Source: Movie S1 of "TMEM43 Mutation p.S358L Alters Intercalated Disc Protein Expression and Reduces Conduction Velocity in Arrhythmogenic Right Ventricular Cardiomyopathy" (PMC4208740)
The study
The authors use HL-1 cells, a beating mouse atrial cardiomyocyte line, to ask what the membrane protein TMEM43 and its p.S358L variant, found in an inherited arrhythmogenic heart muscle disease, do to cell-cell junction proteins and electrical conduction. They compare non-transfected cells with lines stably expressing GFP-tagged wild-type or p.S358L TMEM43.

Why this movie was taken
It is the non-transfected control of a set of three recordings, one per cell type. A confluent monolayer was loaded with the voltage-sensitive dye di-4-ANEPPS, filmed with a CMOS camera and paced electrically at 2.5 Hz (one cycle is 400 ms). Single panel, 100 by 100 pixels. In the related activation maps the bipolar pacing electrode is on the right; a dark shape at lower right here may be the electrode, but it is not labelled. The grey image is probably the camera view and the coloured overlay probably the processed dye signal; the paper does not explain the colours. Frame interval and spatial scale are not given.

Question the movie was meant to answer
How does electrical activation behave across a control monolayer during pacing?

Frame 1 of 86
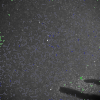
The system is a confluent sheet of HL-1 atrial cardiomyocytes, which should behave as one electrically connected tissue. In cardiac muscle generally, a stimulus depolarises cells to threshold, voltage-gated sodium channels open, and current passes through connexin gap junctions to bring the next cells to threshold. Desmosomes and adherens junctions hold the membranes together and help keep those gap junctions in place, so a protein that disturbs junctions could slow or fragment conduction. These cells carry no TMEM43 transgene and set the baseline. Di-4-ANEPPS sits in the plasma membrane and its fluorescence shifts with voltage, so it reports depolarisation rather than contraction or calcium.

At this moment most of the sheet appears to be at rest, between paced beats: the processed signal over it is only faint, scattered speckle without a front. The two dark prongs are probably the poles of the bipolar electrode. A small, stronger patch lies at the tip of one prong, with weaker spots between them, and could be the first cells captured by a stimulus. Another cluster sits at the far edge of the sheet, perhaps the tail of the previous beat, or noise where the dye image is dim. A single frame cannot decide; a patch that grows outward from the electrode would indicate capture.

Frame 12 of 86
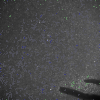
The monolayer stays electrically quiet over this interval, with no activation front leaving the electrode. The signal between the two poles comes and goes from frame to frame without spreading into neighbouring cells, so the patch I suggested might be early capture in the first frame was probably noise or a local electrode effect. A captured group of well-coupled cells should recruit its neighbours within milliseconds. The cluster at the far edge has mostly gone, which would fit the last cells of a previous beat repolarising, but an isolated edge fluctuation in dim dye explains it equally well.

The cells are therefore probably in diastole, held near resting potential while their sodium channels recover from inactivation and become available for the next stimulus. The scattered speckle across the sheet reshuffles without moving in any direction, so it gives the noise level against which a real wave must stand out.

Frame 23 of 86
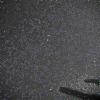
The monolayer is still between beats: no group of cells starts a depolarisation that passes to its neighbours. The signal between the electrode poles rises and falls repeatedly, strong at frames 16, 18-19 and 22 and faint at frames 20-21 and 23, but it never leaves that pocket. Captured, well-coupled cells should instead have driven current through their gap junctions and recruited the sheet around them.

The faint speckle thins across the whole sheet whenever the inter-pole signal is strong and returns when it fades, roughly every third frame. Such a recurring, simultaneous shift, with no travelling edge, points to a shared ripple in light or baseline rather than to conduction, and it gives little reason to suspect a subthreshold response of cells beside the electrode. Small brightenings and dimmings that last a single frame should therefore not be read as cell events.

The quiet sheet still fits diastole, with cells probably near resting potential and excitable. It also shows no spontaneous focus arising away from the electrode, although HL-1 cells can beat on their own. Conduction cannot be judged until a front appears.

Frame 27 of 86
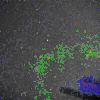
The pacing stimulus has probably just captured the sheet, which is starting its first clear activation. Signal appears along one electrode pole from frame 24 and grows. In frame 25 the faint resting speckle already almost vanishes from the nearer half of the sheet, while by frame 26 it is back in the cells farthest away. The nearer cells are therefore probably beginning to depolarise over a wide area together with the stimulus, before a strong signal appears. At frames 26 and 27 a sparse arc then lights up, curving around the electrode. Sodium channels are probably opening in these cells, while the far sheet is still at rest.

The pole signal differs from the arc's and even covers the opaque shaft, so it is partly a stimulus or electrode artefact, although opposite membrane polarisation beside the pole could contribute.

The cells between electrode and arc show little strong signal, and no front was seen crossing them. The stimulus field may have excited the arc's cells directly, or a wave may have outrun the frame rate; smoothing in time could also spread the early shift. The arc's patchiness could be weak dye signal rather than uneven coupling; continued outward movement would establish propagation.

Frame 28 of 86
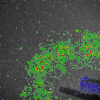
The paced activation is now well established: cells already active in the arc are probably depolarising further along their upstroke, and a broad belt of neighbouring cells is joining them. The strongest signal builds where the arc first appeared. In one frame the outer edge jumps outward by roughly 6 to 17 per cent of the view's width, most on the flank farther from the poles and in the adjoining diagonal sector, and the sheet beyond is still quiet. Gap-junction current may be bringing the next cells to threshold, but so wide a jump could equally be cells that the stimulus field brought to threshold at almost the same time.

Most gaps within the arc fill in this single frame, so its earlier patchiness was probably signal near the noise level rather than uncoupled cells.

The band also widens back toward the electrode, which a simple outward wave does not explain. Those cells may be recruited backward from the arc, may have fired earlier but only now exceed the display threshold, or may have been delayed by the stimulus field. The pole signal shrinks and weakens as the cells' response grows, supporting a brief stimulus effect there.

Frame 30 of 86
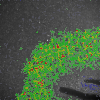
The paced beat is now spreading as a true wave: over two frames, the active cells recruit resting neighbours along the whole outer edge of the arc, joining its separate clusters into one nearly continuous band. This sustained outward advance supports propagation, probably by gap-junction current bringing each next row of cells to threshold. No sector fails to activate, so the control sheet shows no block so far, though the edge is too ragged to judge small local delays.

The strongest signal rises at first in the earliest clusters, then becomes more evenly spread through the band, probably as those cells finish their upstroke and later ones catch up. None of the band has clearly repolarised.

Filling toward the electrode slows, leaving cells around the poles without signal. They may be refractory, injured or altered by the stimulus field, or their response may be hidden by processing. The pole signal has nearly gone, again fitting a brief stimulus effect.

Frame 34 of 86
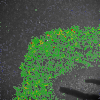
The wavefront is still recruiting resting cells, while those it activated first begin to lose signal behind it. The advance is uneven: it is largest along the diagonal sector farthest from the electrode, where an indentation in the edge fills in, and much smaller along the two flanks. Cells bordering an indentation probably receive gap-junction current from several active neighbours at once, so they reach threshold sooner and the front smooths out. The slower flanks could reflect weaker coupling or excitability, or cells beyond them whose dye signal is below threshold; there is no clear block.

From frame 33 the strongest signal drops across the band and gaps reopen mainly in its middle and inner parts, while the remaining peaks lie mostly near the outer edge. This order, front strong and rear fading, suggests early repolarisation following activation, probably as potassium currents outweigh inward current. Signal processing could also make a sustained plateau appear to decay. The pole signal has now vanished while the cells stay active, strengthening its reading as a stimulus effect.

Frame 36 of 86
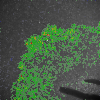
Activation is now a travelling pulse with a leading and a trailing side: cells at the outer rim are still being recruited, while those behind them lose their signal. The fade is steepest at frame 36, when the inner band and the flank above the electrode break into sparse, weak signal but the rim stays dense. The cells that responded first are thus the first to fade. That order would fit repolarisation following the path of activation, but also a processed signal that decays after the upstroke. Resting-sheet speckle also thins with the shared ripple, but that would not by itself spare the rim.

The cells advance the front in the diagonal sector, as two lobes with a notch between them, and about equally along the part of the far flank nearest the edge of the view; the edge has therefore not smoothed as I suggested. Bulging lobes must feed current into more resting cells and should slow, so their lead hints at locally better coupling or excitability, or at brighter dye. Above the electrode the outer part of the flank creeps forward, but its inner part, next to the diagonal sector, almost stops. The opposite flank keeps its signal longer, so recovery is uneven too.

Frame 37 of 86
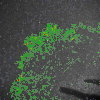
Cells across the inner and middle band lose their signal almost together, leaving a thinner, active rim. These are the cells that became active together around frames 27 to 30, and each group has stayed above the display level for about the same time, some nine or ten frames. Their joint fade therefore follows from their joint start; it does not need a separate process that pulls recovery into step. The flank beside the electrode that held its signal longest is now fading too.

The fade may be potassium currents returning these cells toward rest, or processing that removes a sustained plateau. In other HL-1 recordings action potentials last only about 25-45 ms to 90 per cent recovery (PMC4474436, PMC3938655), so either is possible while the frame interval is unknown. A shared one-frame dimming probably sharpens the drop.

The rear has swept outward much faster than the front, but the front has not stalled: it moves by up to about 1.5 per cent of the view's width in this frame, close to its recent pace, except in the inner part of the flank above the electrode, where it stands still. Cells beyond the rim remain quiet apart from faint speckle.

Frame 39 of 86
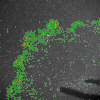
Activation is still propagating: cells along almost the whole outer rim bring resting neighbours to threshold, so there is no general halt. The front moves outward by about 1 to 2 per cent of the view's width per frame in the two diagonal lobes and along both flanks. On the flank farther from the poles, newly active cells bridge a gap in the rim, probably because gap-junction current reaches them from both sides. The notch between the lobes remains, and the flank above the electrode thins to a patchy line, with its inner part hardly advancing, so conduction is locally uneven, or the dye is dimmer there.

Behind the rim, signal shrinks to scattered specks, including on the late-fading flank, leaving a narrow moving band. These cells are probably repolarising or still refractory, which would keep the wave from turning back. If the processing emphasises rapid voltage change, however, the band marks mainly the upstroke, and cells behind it could still be depolarised.

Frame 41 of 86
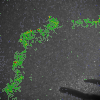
The cells behind the wave have now nearly all lost their strong signal: most of the scattered remnants vanish by frame 40, leaving a quiet interior and a narrow active band. No cells there light up again, so nothing suggests re-entry toward the electrode. The faint speckle typical of the resting sheet is still largely missing from this interior, although it is present in cells not yet reached. The dye signal there may therefore still lie slightly above its resting level, as in cells that have not fully repolarised, or it may be a lag of the processing.

At the rim, recruitment continues at about the same pace, near 1 per cent of the view's width per frame. Cells edge outward in the lobe nearest the far flank and at that flank's end, and new cells join beside the thin neck between them. Several of the strongest signals now sit on the outermost edge, as expected if the newest cells are in their upstroke.

The wave is no longer visibly continuous. Between the upper lobe and the flank above the electrode, the sparse signal disappears and no cells beyond it activate. A shared dimming at frames 40 and 41 accounts for part of the loss, but the front has hardly advanced here since about frame 34. This gap could be local slowing or block, or dye signal below threshold; later activation from either side would argue against lasting block.

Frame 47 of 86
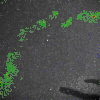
The sheet conducts past some of its weak spots, and the gap I left open at frame 41 starts to fill. Between the upper lobe and the flank above the electrode, a few specks appear at frames 42-44 and a cluster of cells activates at about frame 45, just as the cells on both sides of it fade and still nearer the electrode than the lobe. Its first clear cells lie beside the flank and the signal then extends toward the lobe, so the flank probably recruited them, late because of weaker coupling or excitability; weak specks on the lobe's side leave a second input possible. No cells just beyond the cluster follow yet.

Both flanks advance steadily, and the far flank has carried the wave to the edge of the view. At the diagonal corner, cells barely extend the front and their signal breaks up, opening a gap beside the old neck; slowing is possible, but the camera image is darkest there, so dim dye may hide the response.

The active band stays narrow as both its edges move outward, because each group of cells still shows strong signal for only about seven to ten frames. Whether that span is the upstroke as processed or much of the short HL-1 action potential cannot be told. The interior shows no re-excitation.

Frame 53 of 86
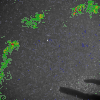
The wave is finishing its outward run through the sheet, and some cells that had lagged are being recruited late from the side. At the far flank, the active band slides out of view along the edge while its upper end grows toward the diagonal corner, its tip cells strengthening from frame 51. This fills part of the gap beside the old neck, so the slowing there was not lasting block in those cells. Gap-junction current from the active flank probably brought them to threshold.

The central diagonal cells regroup into a compact, stronger patch farther out, and the flank above the electrode also advances as its inner end intensifies. Between them, however, the late cluster fades almost in place and the small group at the tip of the upper lobe disappears by frame 53, both without visible successors. Dye brightness in the cells they fail to excite is higher than in the far corner of the sheet, so local conduction failure, or a strip of poorly excitable cells, is more likely than a dim signal alone.

Across the earlier-activated interior, the faint speckle seen before the stimulus returns, from about frame 50. It comes back at its earlier density, about 20 frames after the cells there activated, so it probably marks the dye signal settling back to its resting level. This fits recovery of resting potential, although a slow tail left by filtering would look similar.

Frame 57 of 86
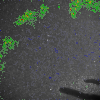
The last part of the sheet in view is still being recruited, and the diagonal corner is where activation lingers. The central diagonal cells first weaken to frame 55. The strongest signal then reappears at the patch's outer end by frames 56 and 57, as the band lengthens toward the far flank. This handover suggests that older cells are finishing their response while newly reached neighbours begin theirs, probably through gap-junction current.

The far flank's upper end also pushes outward and broadens, while the rest of that flank leaves the view; its slight thinning at frame 57 coincides with a shared dimming. Above the electrode, the separate clusters join and reach the edge, but cells at their inner end stay strongly active longer, so local conduction there probably lags. In the gap beside them only a tiny group of specks shows, so almost none of those cells have responded yet; weak coupling or low excitability remain possible.

The interior shows no re-excitation; its speckle is now at the level seen before the stimulus, as expected if those cells have returned to rest.

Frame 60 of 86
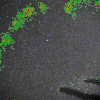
Activation is closing its remaining gaps sideways as well as running outward. The central diagonal band extends toward the far flank, where new tip cells peak at frame 59 and then weaken as others beyond them join. By frame 60 it almost meets the far flank's upper group, which has advanced and filled in. Cells in this last gap are probably being brought to threshold by gap-junction current from the central band, and perhaps from both sides, which argues against lasting block here.

Above the electrode, most of the flank fades or leaves the view, but its inner end recruits cells into the neighbouring gap and grows strongest there as older cells fade. The tiny group of specks in that gap disappears without recruiting neighbours. The gap has narrowed but not closed.

Weak signal beside the electrode poles is too sparse to indicate new capture, and the interior remains unexcited.

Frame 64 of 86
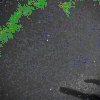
The lagging cells in the diagonal corner now work as one front again. The last gap to the far flank closes by frame 61, and by frame 62 a separate cluster toward the flank above the electrode has joined too. This continuous band is good evidence against lasting block there. It also shows measurable signal in the dimmest part of the sheet, so dim dye alone does not explain the earlier gaps; slow local recruitment probably contributed.

The joined cells keep advancing outward, and by frame 64 the strongest signals lie mainly along the outer edge, as expected if the newest cells are in their upstroke.

Above the electrode, most of the flank leaves the view or fades. Its inner end recruits cells sideways, while a short tail of cells stays active behind it. The remaining gap narrows but does not close, so conduction there is still delayed or unresolved.

The interior shows no re-excitation, and the weak signal at the poles disperses without capture.

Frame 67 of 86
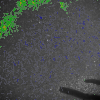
The wave is leaving the view at the diagonal corner, where cells still recruit resting neighbours outward while those behind lose their signal. Strong cells at the outer edge remain through frame 66 as the front pushes on. At frame 67 the signal weakens over the whole corner and the bridge between the far-flank and central groups thins, but in the same frame the faint speckle becomes dense over the entire resting sheet. The drop is therefore mostly the shared ripple in baseline, and it does not show that these cells have finished their response. The two groups remain joined.

Above the electrode, the cluster's tail fades and its inner end stops recruiting sideways. The gap now narrows mainly from the other side, as the diagonal band extends along the edge of the view, but whether the two fronts meet cannot be seen.

Interior speckle is sparse at frames 65 and 66 while weak specks appear around the poles, then both reverse, again as the ripple predicts. No re-excitation appears in the interior.

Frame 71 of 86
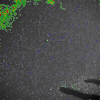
The diagonal corner is now the main part of the sheet in view still activating. The front pushes farther into the resting corner while the far-flank side of its rear clears, so excitation is still handed outward, probably through gap junctions. The bridge between the far-flank and central groups thickens by frame 69 as the shared dimming of frame 67 reverses. The corner's strong peaks through frame 71 are no more numerous than when the groups joined around frames 60 to 62, so they give no sign that cells fed from both sides rise more synchronously.

Toward the flank above the electrode, the old cluster nearly disappears. Cells along the outer edge of the former gap become strongly active from frame 69 as an extension of the diagonal band, which then fades behind them. They were therefore late rather than permanently blocked, probably recruited from the diagonal side. The cells between them and the place where the earlier late cluster died out still show no response, so the wave is passing around that strip rather than through it.

Pole specks rise as interior speckle thins, around frame 69, then largely subside: again baseline ripple rather than capture or re-entry.

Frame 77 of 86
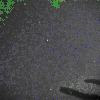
The diagonal corner is finishing its response, while the last laggards are still being excited sideways. In the corner, cells lose signal steadily from the rear outward, and the strong peaks fade after frame 73, leaving only a broken patch by frame 77. This fits the wave leaving the view with no cells behind it re-excited.

Above the electrode, the late cells at the outer edge of the former gap recruit neighbours away from the diagonal corner and, from about frame 75, slightly back toward the electrode. The old cluster's tail disappears by frame 74, and activation then nearly reaches its place. Gap-junction current is probably entering poorly coupled or less excitable cells from the diagonal side. These cells were late, not permanently blocked, but a strip between them and the earlier late cluster still shows no clear activation in this beat. The wave has gone around it, so that strip may be locally blocked or may hold few excitable cells. Spread into already activated cells would instead suggest local re-entry, but the patch stays small and the interior remains unexcited.

Weak specks around the poles rise and fall with the shared ripple and show no outward spread or capture.

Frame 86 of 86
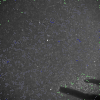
The paced beat has ended in the part of the sheet in view, and the cells return to the quiet state seen before the stimulus. The corner cells lose their activation signal first, with only remnants by frame 81. The laggards above the electrode hold theirs to about frame 79, then fade almost in place and are gone by frame 83. They excite no cells behind them, so their slight spread toward the electrode was probably late filling-in rather than re-entry. Neighbours there were probably still refractory, or not excitable.

Specks around the poles flicker at about the level seen before the stimulus, and no front leaves them, so they are not evidence of a new capture.

The control monolayer therefore carried one outward wave through almost the whole view without re-excitation. Gap-junction coupling was probably sufficient overall, though uneven: one small strip between the flank above the electrode and the diagonal corner showed almost no activation, and the wave went around it. Every activated region kept its strong signal for about nine frames and was back at its resting speckle roughly 20 frames after activation, so recovery followed the order of activation; whether that span is the true action potential or partly filtering is unresolved.

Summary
HL-1 atrial cells work as an electrically joined sheet. Paced cells depolarise, probably by opening sodium channels, and gap-junction current brings their neighbours to threshold; di-4-ANEPPS reports the voltage change. The frame interval is not given, so times are frame numbers. If pacing at 2.5 Hz went on throughout, the lack of a second stimulus in the 62 frames after frame 24 means each frame lasts less than about 6.5 ms.

The sheet stayed quiet through frame 23. The stimulus appeared at frame 24; by frame 27 cells in an arc around the electrode activated, and by frame 30 they formed a broad, nearly continuous band. The front then recruited resting cells outward while signal faded behind it, leaving a narrow, patchy band by frame 41. The far flank reached the edge of the view first, then the flank above the electrode. Lagging cells in the diagonal corner joined into one front at frames 60-64, and the last laggards, between that corner and the flank above the electrode, faded by frame 83. The sheet was quiet again at frame 86.

Each region kept strong signal for about nine frames, and its resting speckle returned about 20 frames after activation, in the order of activation. HL-1 action potentials last roughly 25-45 ms elsewhere (PMC4474436, PMC3938655), so this may include repolarisation, but filtering could produce it too. A sheet-wide ripple about every third frame accounts for many one-frame dimmings.

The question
The movie answers partly. The control monolayer conducted one beat outward from the electrode region across almost the whole view and then became quiet, with no re-entry and no spontaneous focus (frames 27-47 for spread, 60-83 for completion, 86 for quiet). Conduction was not uniform: breaks at frame 41 were mostly filled later, from the side, but one strip of about 1 per cent of the view showed almost no activation and the wave went around it.

Speed cannot be measured without a time and length scale. One activation cannot show beat-to-beat stability or reliable capture at 2.5 Hz, nor whether the strip is always silent. The movie alone says nothing about TMEM43 or p.S358L. In the companion recordings the wave recurs every 16 frames (wild type) and about every 32 frames (p.S358L), so frame intervals probably differ and advance per frame cannot be compared directly.

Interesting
1. Cells between the flank above the electrode and the diagonal corner activated late, largely from the side (frames 41-77), around a strip that stayed silent although its dye image was brighter than the corner that responded. Weak coupling, low excitability or non-muscle cells could explain this. The delay and the silence in this beat are fairly certain, the cause is not. Pacing from another side, then staining connexins, sodium channels and nuclei in the same sheet, would separate these.

2. Cells became active over a broad band within a few frames (27-30), with the edge jumping by 6-17 per cent of the view's width in one frame, but afterwards most of the front advanced by about 1 per cent per frame with no clear further slowing. This favours direct excitation of many cells by the stimulus field over gradual slowing with distance. I am fairly sure of the change in pace, less of its cause. Varying stimulus strength and plotting activation time against distance from raw traces would test it.

3. Cells around the poles never showed a propagated activation signal, while an opposite-looking signal appeared beside one pole (frames 24-30). In both companion recordings activation starts close to the poles, so the silence here is not inherent in the method. Field-induced hyperpolarisation, injury or artefact are possible; confidence is low. Reversing polarity, moving the electrode and recording a dye-loaded sheet with sodium channels blocked would help.

